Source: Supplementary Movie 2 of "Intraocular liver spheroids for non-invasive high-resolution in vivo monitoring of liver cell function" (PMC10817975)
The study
The authors make spheroids from mouse primary liver cells enriched for hepatocytes, transplant them onto the iris in the anterior chamber of the eye of recipient mice, and image them through the cornea by confocal microscopy in living, anaesthetised animals. They test which liver cell features and functions can be followed there.

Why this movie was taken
It is part of a bile export assay. The dye CMFDA is injected into the tail vein; cells that take it up convert it to fluorescent CMF-5 (green, excited at 488 nm), the only channel shown. The focal plane moves through one engrafted spheroid, so changes between frames reflect depth as well as any change over time. The printed clock runs from about 19.6 to 38.7 s, roughly 0.4 s per frame; it is not stated to be time since injection. In this assay, grafts were imaged after about 1 month; the age of this graft and the z-step are not given. Scale bar 50 µm.

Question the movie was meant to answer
Where is the CMF-5 signal within the engrafted spheroid, and how is it arranged through its depth?

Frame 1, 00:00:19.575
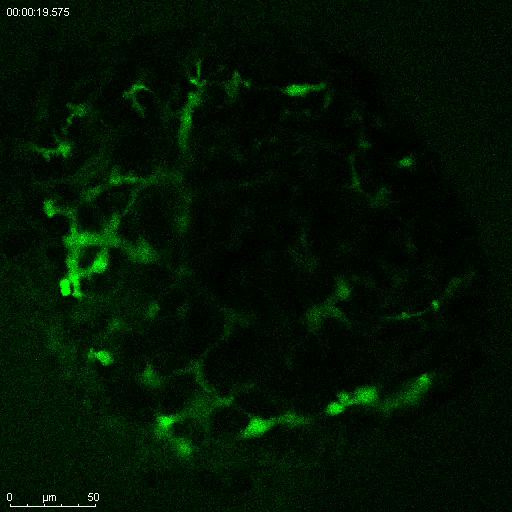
The graft is a ball of mouse liver cells, mostly hepatocytes, living on the iris and supplied by the host's blood. Hepatocytes are polarised: they take up solutes from blood at their basolateral face and export bile across the apical membrane into canaliculi, narrow channels sealed between neighbouring cells. CMFDA enters cells passively; esterases then release the fluorescent product, which in hepatocytes is known to be conjugated to glutathione and pumped into canaliculi, largely by Mrp2. The assay asks whether engrafted cells still do this.

At this plane, CMF-5 is already present and unevenly distributed through a spheroid about 250 µm across. It fills branching tracts that join into a mesh on one flank and outline dark areas, some about the size of hepatocytes, while brighter patches lie along the margin. Dark cell bodies beside bright tracts fit dye cleared into shared canaliculi, but they would also fit poor uptake. The thinnest branches, 2–3 µm wide, are plausible canaliculi; tracts of 7–8 µm are wide for normal ones and could be dilated canaliculi, blood vessels or labelled non-parenchymal cells. One channel cannot separate these. The interior is dimmer, perhaps from less dye or from light lost in tissue. Following the tracts through depth will test their continuity.

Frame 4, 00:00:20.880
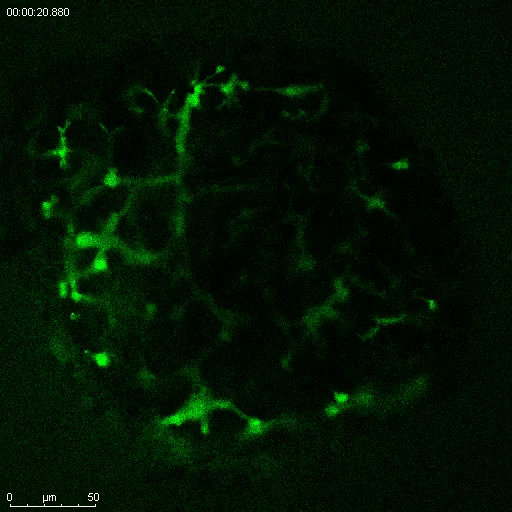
The CMF-5-filled compartments run through the depth of the graft and connect with one another. Patches that looked separate 1.3 s ago now join. One tract, about 5–7 µm wide, runs some 85 µm inward from the margin and gives off side branches, and the mesh beside it still encloses dark areas about 25 µm across, the size of a hepatocyte. At the opposite margin, a dim tract is replaced by a bright branched body linked to a neighbouring node by a strand about 3 µm wide, while signal further along that margin fades. Cells could not rebuild channels this fast, and gains beside losses fit a shift in focal plane better than new secretion, although some dye movement cannot be excluded.

Junctions and short side twigs between dark cells strengthen the case for a canalicular network. The branched body, over 10 µm thick at its centre, remains ambiguous: it could be a dilated canalicular junction or a dye-loaded non-parenchymal cell with processes.

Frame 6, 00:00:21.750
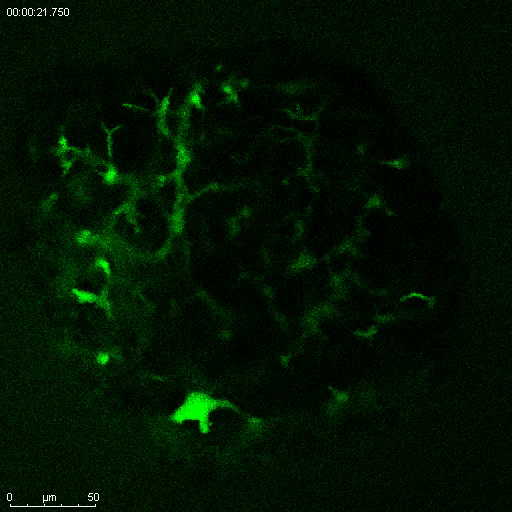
CMF-5 at this level fills finer branches that run between dark, hepatocyte-sized spaces, the arrangement expected if hepatocytes share canaliculi. Near one margin, a forked twig about 2-3 µm wide and 25 µm long rises from a bright node. Across the graft, a dim tract with delicate side twigs appears, while a thin arc follows what is probably the edge of a cell. The long tract persists and now curves into the neighbouring mesh, partly enclosing a dark area; some cross-links fade. These mixed gains and losses again fit a focal shift. Faint patches deeper in the graft show that dye is not confined to its rim.

The marginal branched body is now an intensely bright mass about 25 µm across with short arms. Its concave edges around dark areas fit bile pooled between rounded cells, perhaps because drainage is poor, but its size equally fits a dye-retaining cell with processes. If it is a cell, its signal reports retention rather than export.

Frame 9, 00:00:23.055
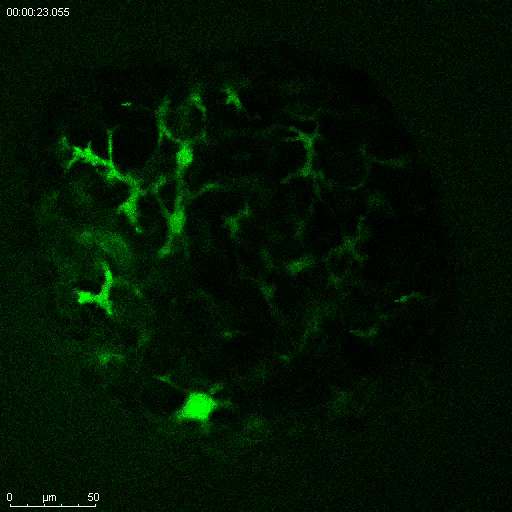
The CMF-5-filled spaces keep nearly the same arrangement for about 0.9 s, then change across the whole graft within the last 0.4 s. That abruptness points to a focal step rather than secretion; the preceding stillness shows no obvious dye flow on this timescale.

At the new level, the forked twig's bright node becomes part of a continuous, side-branched tract about 70 µm long, linked to the long tract by fine strands. The long tract narrows between swellings about 9 µm wide, and its outer end splits around a dark, hepatocyte-sized space. Its inner end no longer curves into the mesh, so that connection lies at another depth. Thin arms also spread from a junction across the graft. This fits canaliculi following hepatocyte borders and meeting where several cells abut, with the swellings perhaps locally dilated.

The bright marginal mass is now compact, about 20 µm across, with short, fine projections. This leans toward a dye-retaining cell, though pooled bile remains possible.

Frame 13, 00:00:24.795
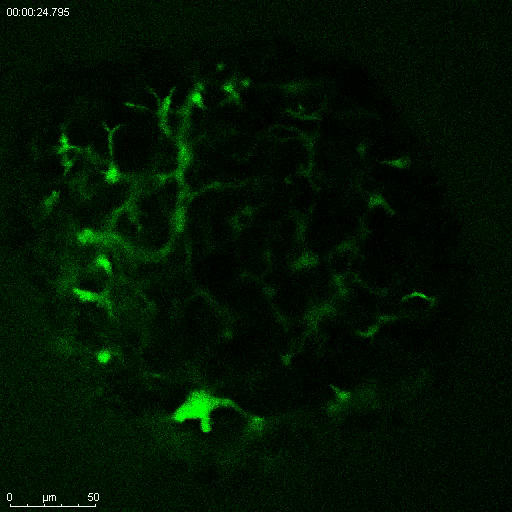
The hepatocytes probably share one long channel here. The main CMF-5-filled tract now runs unbroken for roughly 140 µm from the margin, then curves around dark, hepatocyte-sized spaces to a bright node near another margin. The curved stretch was a blur that sharpened mainly over the last 0.9 s, while the side-branched tract next to it faded to leave the forked twig standing on its node. Both the curve and the twig were described at 21.750, so focus has probably moved back toward that level, and their return suggests a stable network seen at different depths.

Mostly 5-7 µm wide, the tract could be a distended canaliculus meeting thinner ones; canaliculi are normally only 0.5-2 µm across (PMC7527507). Its side branches favour this. A vessel is not excluded, since mouse sinusoids average nearly 10 µm across (PMC3996365). Continuity shows that the spaces connect, but no dye is seen moving along them, so drainage and its direction remain unknown.

The bright marginal mass again has arms, one tapering around a dark space to a neighbouring node. Its compact outline at 23.055 was therefore one section of a branched body, which weakens the earlier lean toward a cell; pooled bile and a dye-retaining cell remain open.

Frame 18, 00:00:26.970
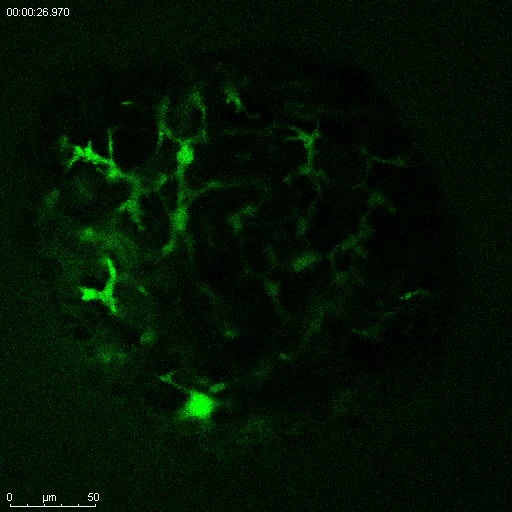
The engrafted cells show the same CMF-5 architecture as at 23.055, so the network is probably stable anatomy sampled again rather than bile moving. The pattern changes little until about 26.1 s, then shifts mainly in the last 0.4 s. The side-branched tract returns as a continuous run of about 70 µm, the long tract loses its inward curve, and the marginal mass becomes compact with fine arms. This recurrence points to focus moving back and forth, with no obvious dye redistribution over 4 s.

The long tract's outer end now splits at a 9-10 µm swelling into thin branches around a dark space about 25 µm across, as canaliculi would if they skirted a single hepatocyte. Sinusoids also border hepatocytes, but the short, spiky side twigs suit canaliculi better, unless they merely leave the plane.

Two separate bright patches near the margin join into a Y-shaped body beside dark spaces, another connection hidden at the previous depth. It could be a canalicular junction or a labelled cell with processes.

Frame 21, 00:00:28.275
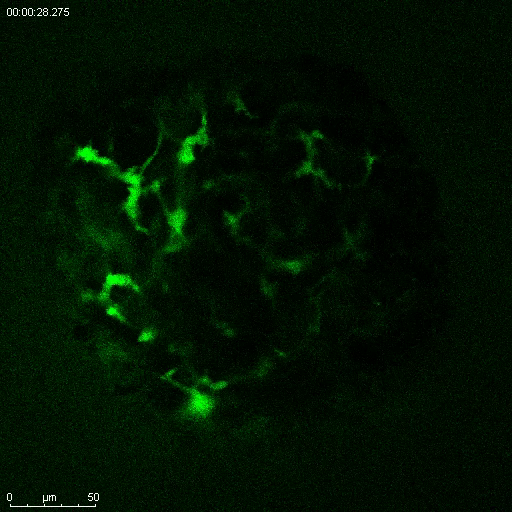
The engrafted hepatocytes probably share canaliculi over several of their faces, since CMF-5 tracts wrap different sides of the same dark spaces as focus moves. The largest change comes in the first 0.4 s, with smaller ones following, which again suggests depth rather than secretion. The Y-shaped body opens into a C around a dark space about 20 µm across, favouring a channel on a cell border, though a cell process curling round its neighbour could look similar. A thin strand, about 3 µm wide and 30 µm long, now links the side-branched tract to the branches at the long tract's outer end. Across the graft, a fine arc closes around another dark space, then partly fades.

The long tract dims between its two swellings while both stay bright. They therefore extend further in depth than their link, and may be junctions or channels running along the optical axis rather than local dilations, as suggested earlier. The marginal mass keeps its fine arms, leaving its identity unresolved.

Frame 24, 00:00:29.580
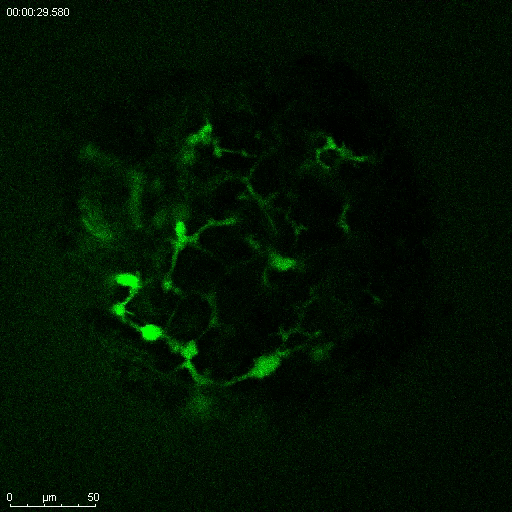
The graft's canalicular network probably extends well into its interior. Thin CMF-5-filled branches, many 2-4 µm wide, now run between dark, hepatocyte-sized spaces; one fine loop almost encloses a space about 25 µm across, and a separate small ring, about 12 µm across, sharpens on the far flank. Modest changes come first; nearly the whole pattern is then replaced within the last 0.4 s, as the side-branched tract blurs and fine branches sharpen elsewhere. A focal step explains this better than dye movement.

The long tract's inner swelling now gives off two branches, each about 30 µm long, supporting its interpretation as a junction. The C-shaped body becomes a cap joined to its node along the other side of the dark space, and then to a beaded chain of roughly 140 µm near the margin. Canaliculi with local bile pooling could produce such beads, but so could labelled cells linked by processes; an evenly wide vessel fits less well.

The marginal mass blurs as this chain sharpens where its arms had been, favouring a connected bile pool without proving it.

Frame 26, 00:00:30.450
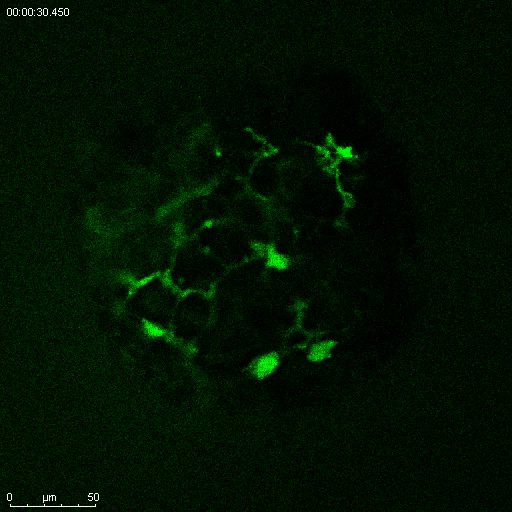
The hepatocytes probably share canaliculi as a honeycomb at this depth. Fine CMF-5-filled tracts now outline adjoining dark spaces about 20-30 µm across and share walls between them, stronger support for cell-border channels than single loops gave; the 25 µm loop seen at 29.580 persists as one of these compartments. Little changes until about 30.0 s, then almost the whole pattern is replaced within 0.4 s, again fitting a focal step rather than secretion. One route now runs roughly 90 µm from the margin between these spaces to the bright interior mass, so peripheral and central parts of the graft appear connected, though part of the route is faint.

The marginal chain loses its links while several beads stay bright, and another body, about 17 by 9 µm, sharpens beside it. These bodies extend further in depth than their connections, as expected of bile-filled junctions or dye-retaining cells, so the chain no longer settles the choice. On the far flank, the small ring becomes a spiky cluster with a thin strand over 30 µm long, either converging canaliculi or a cell with processes. A smoother, dim tract on the opposite flank could be a vessel or an out-of-focus channel.

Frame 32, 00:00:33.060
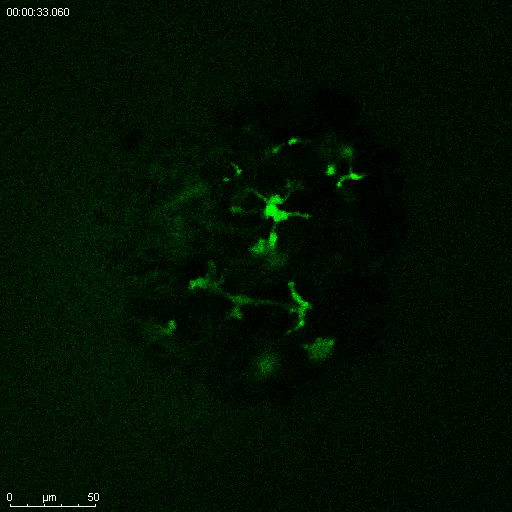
The dye-filled network gives way here to a star-shaped body, which makes a labelled non-parenchymal cell a stronger alternative to hepatocyte canaliculi in this part of the graft. The honeycomb is lost in two quick steps between about 30.9 and 31.8 s, the pattern then holds for 0.9 s, and it changes again in the last 0.4 s, as expected of focal steps rather than secretion. Over the interval the CMF-5-labelled region narrows from about 160 to 120 µm, so focus is probably approaching one pole of the ball of cells.

The bright interior mass first divides into lobes joined to a faint neighbouring body. That body then sharpens into a core about 13 µm across with tapering arms spanning some 45 µm. Several canaliculi meeting between hepatocytes could look like this, with bile pooled at the junction, but so could a macrophage or stellate cell that retains dye.

Export channels still have support: a thin strand about 50 µm long crosses between dark spaces to a forked branch. The smooth, dim tract sharpened briefly without side twigs, leaning toward a vessel, before fading. Two marginal bodies dim but persist, so they span several levels.

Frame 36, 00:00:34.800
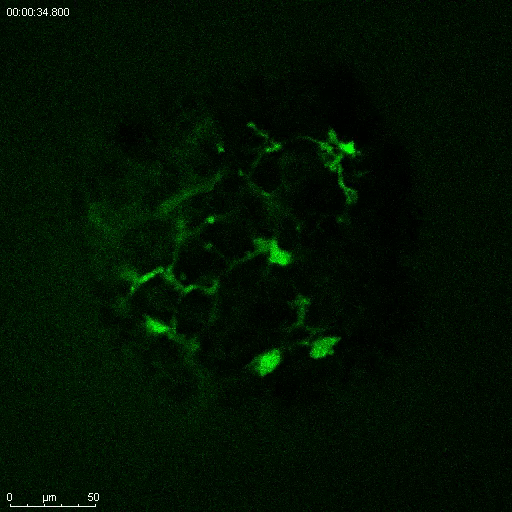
The hepatocytes' probable canalicular honeycomb is back, so the star-shaped body is probably continuous with it at another depth. The graft barely changes until about 33.9 s, apart from two arms of the star becoming clearer as a loop around a dark space about 20 µm wide. The CMF-5-labelled region is then only about 117 µm across, the smallest section so far. Within the next 0.4 s the star disappears, fine tracts again border adjoining spaces about 20-30 µm across, and the labelled region widens, reaching nearly 160 µm at 34.8 s. Focus has therefore probably turned back from near one pole of the graft toward the depth seen near 30.450, which explains this better than secretion.

The star's stem had reached the interior mass, which now joins a thin tract leading toward the honeycomb. That continuity and the loop weaken the lean toward a non-parenchymal cell at 33.060, though a cell touching canaliculi could look connected.

The marginal bodies brighten again as compact ovals about 15 µm long, still either pooled bile or dye-retaining cells. The smooth tract, roughly 5-6 µm wide and 45 µm long, returns dim and without twigs, which still suits a vessel.

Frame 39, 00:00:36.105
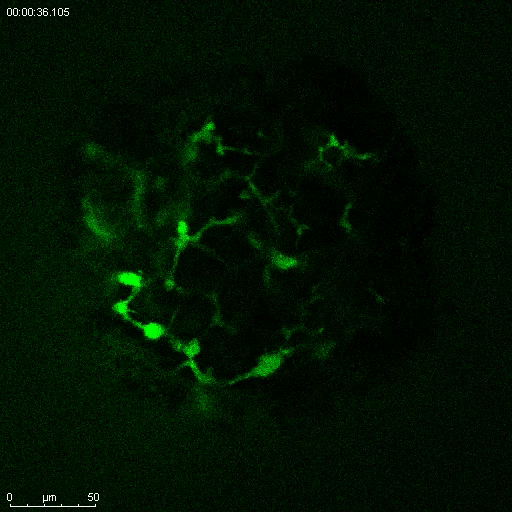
The hepatocytes' fine canalicular network probably joins the bright marginal chain, which would make the beads parts of the same bile space. At 35.235 s, CMF-5-filled walls, the thinnest 2-3 µm wide, run from the honeycomb to the chain and close around a dark, hepatocyte-sized space about 24 by 28 µm. The honeycomb then fades while the chain sharpens to about 130 µm, and one oval body now tapers at both ends into strands, one joining the chain. This favours pooled bile over isolated dye-retaining cells, though cells linked by processes remain possible.

The pattern is nearly that of 29.580, so focus has probably returned to that level, here through changes spread over the interval. The second oval fades almost completely, so it spans less depth than its neighbour. The spiky cluster opens into the small ring seen at 29.580, about 12 µm across, perhaps canaliculi around the tip of a hepatocyte or a small cell. The smooth tract fades. Broader, twigless bands appear near the margin; one lies where the side-branched tract blurred at 29.580, so it is probably that tract out of focus, while a neighbouring arc could be a vessel.

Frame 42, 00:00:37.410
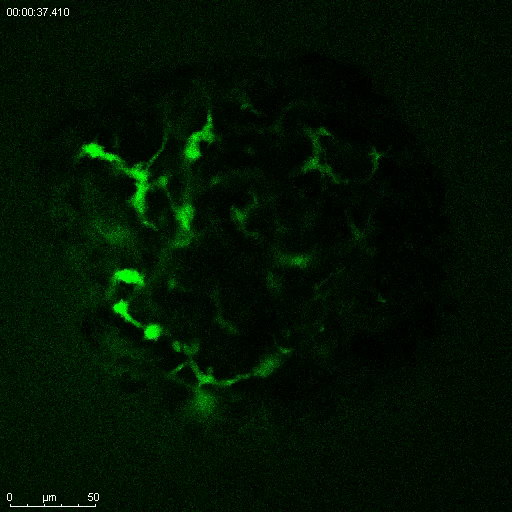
The side-branched channel probably shared by the engrafted hepatocytes near this margin comes back into focus, supporting stable anatomy. Over about 1.3 s, dim bands sharpen progressively into the CMF-5-filled tract followed at 23.055, 26.970 and 28.275, about 65 µm long, mostly 4-7 µm wide, with its thin twig reaching outward. Its side node again sends a strand, about 3 µm wide, to the long tract's inner swelling, so the same connection appears on both passes. The neighbouring arc splits briefly into two parallel lines and then blurs, so it could still be a vessel.

The swelling loses its two branches, and the cap's link to its node switches sides around a dark space. Both reverse the changes from 28.275 to 29.580, and the labelled region widens further, so focus is probably returning through the same layers; secretion would not be expected to retrace that sequence. The marginal mass brightens beside a fork of the chain, supporting a connected bile pool, although a dye-retaining cell touching the chain remains possible.

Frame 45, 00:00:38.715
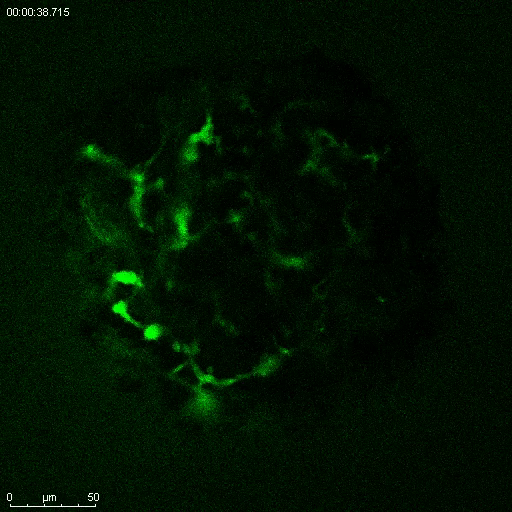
The engrafted hepatocytes probably keep a stable canalicular network, and its central part is again sampled at another depth. Within the first 0.4 s, the inner swelling of the long tract regains a thin CMF-5-filled strand about 30 µm long that reaches a node among dark, hepatocyte-sized spaces. As this branch returns, the side-branched tract dims and its link to the swelling fades. The pattern then holds for about 0.9 s, the new strand only weakening. It closely resembles the pattern about 2 s earlier, between 36.105 and 37.410, which fits a small reversal of focus better than bile suddenly filling one branch and leaving another.

The chain, cap and bright beads barely change, so they probably extend through this depth, or the graft shifted unevenly in the living eye. The smooth arc also returns, still without twigs, and could be a vessel or a defocused channel.

The movie thus supports dye in connected, branching spaces beside dark cells through the depth sampled. Bile export is the likely cause, but without an apical or vessel marker the widest bodies remain unidentified, and no export rate can be read.

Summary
Engrafted hepatocytes probably export CMF-5 into a connected canalicular network. In hepatocytes generally, CMFDA diffuses in, esterases and glutathione S-transferases convert it, and Mrp2 pumps the conjugate into canaliculi (PMC3498151). Uptake and export were not seen here: dye already fills branching tracts at 19.575 s. By 23.055 s these form side-branched tracts beside dark, hepatocyte-sized spaces, and at 24.795 s one runs about 140 µm. At 29.580 s a beaded chain follows one margin; at 30.450 and 34.800 s, fine tracts border adjoining spaces 20-30 µm across. A star-shaped body at 33.060 s raised the alternative of a dye-retaining non-parenchymal cell; its links to neighbouring tracts weakened but did not exclude that.

Many changes were abrupt, and patterns recurred (23.055 and 26.970 s; 28.710 and 37.410 s; 29.580 and 36.105 s; 30.450 and 34.800 s). The labelled region narrowed from roughly 240 µm at 19.575 s to about 117 µm at 33.5-33.9 s, then widened again to about 175 µm. That is expected when focus moves toward one pole of a ball of cells and back through the same layers. The network itself was probably stable.

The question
The movie answers this partly. CMF-5 lies mainly in narrow, branching tracts beside dark cell bodies, and in brighter compact bodies, many near the margin. Through the depths sampled, the tracts join, fork and enclose hepatocyte-sized spaces, so links missing at one level appear at another. Frames 23.055, 29.580 and 34.800 s show this best; 36.105 and 37.410 s show earlier levels largely recovered. Signal also reaches the interior, though unevenly. The arrangement supports export into canaliculi, but without apical, vessel or cell markers it cannot prove it. Unknown z-steps and reversals of focus prevent a true three-dimensional map, the brightest bodies saturate, and no export rate or direction of flow can be read.

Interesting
First, the main tracts are mostly 5-7 µm wide with swellings of about 9 µm, and compact bodies are about 9-25 µm, whereas normal canaliculi are 0.5-2 µm (PMC7527507). Bile may pool because the graft lacks an adequate outlet: obstructed canaliculi in mice can reach the size of sinusoids, and bile-acid-treated hepatocyte organoids form connected lumina up to 10 µm wide (PMC10481669). Width alone cannot exclude vessels, because mouse sinusoids average nearly 10 µm (PMC3996365) and lectin-labelled vessels in the study's other graft movie are roughly 6-13 µm. Those vessels are smoother and lack short side twigs, which favours canaliculi for the twigged tracts here. Confidence is moderate for the tracts and low for the bodies, which could be macrophages or stellate cells. Staining for Mrp2 and ZO-1 alongside F4/80 and desmin would separate these.

Second, the beaded chain follows one margin and connects with finer tracts (29.580, 35.235 s). It might collect bile, perhaps through duct-like cells. Confidence is low, since uneven perfusion or light loss could also favour that margin. CK19 staining and repeated stacks with a vascular dextran would test this.

Third, cell bodies are dark while tracts are bright. Export may have largely emptied the hepatocytes, but poor uptake would look similar. Confidence in clearance is moderate. Imaging fixed planes from injection, with a hepatocyte label and with or without Mrp2 loss, would show whether cells fill first and then empty.

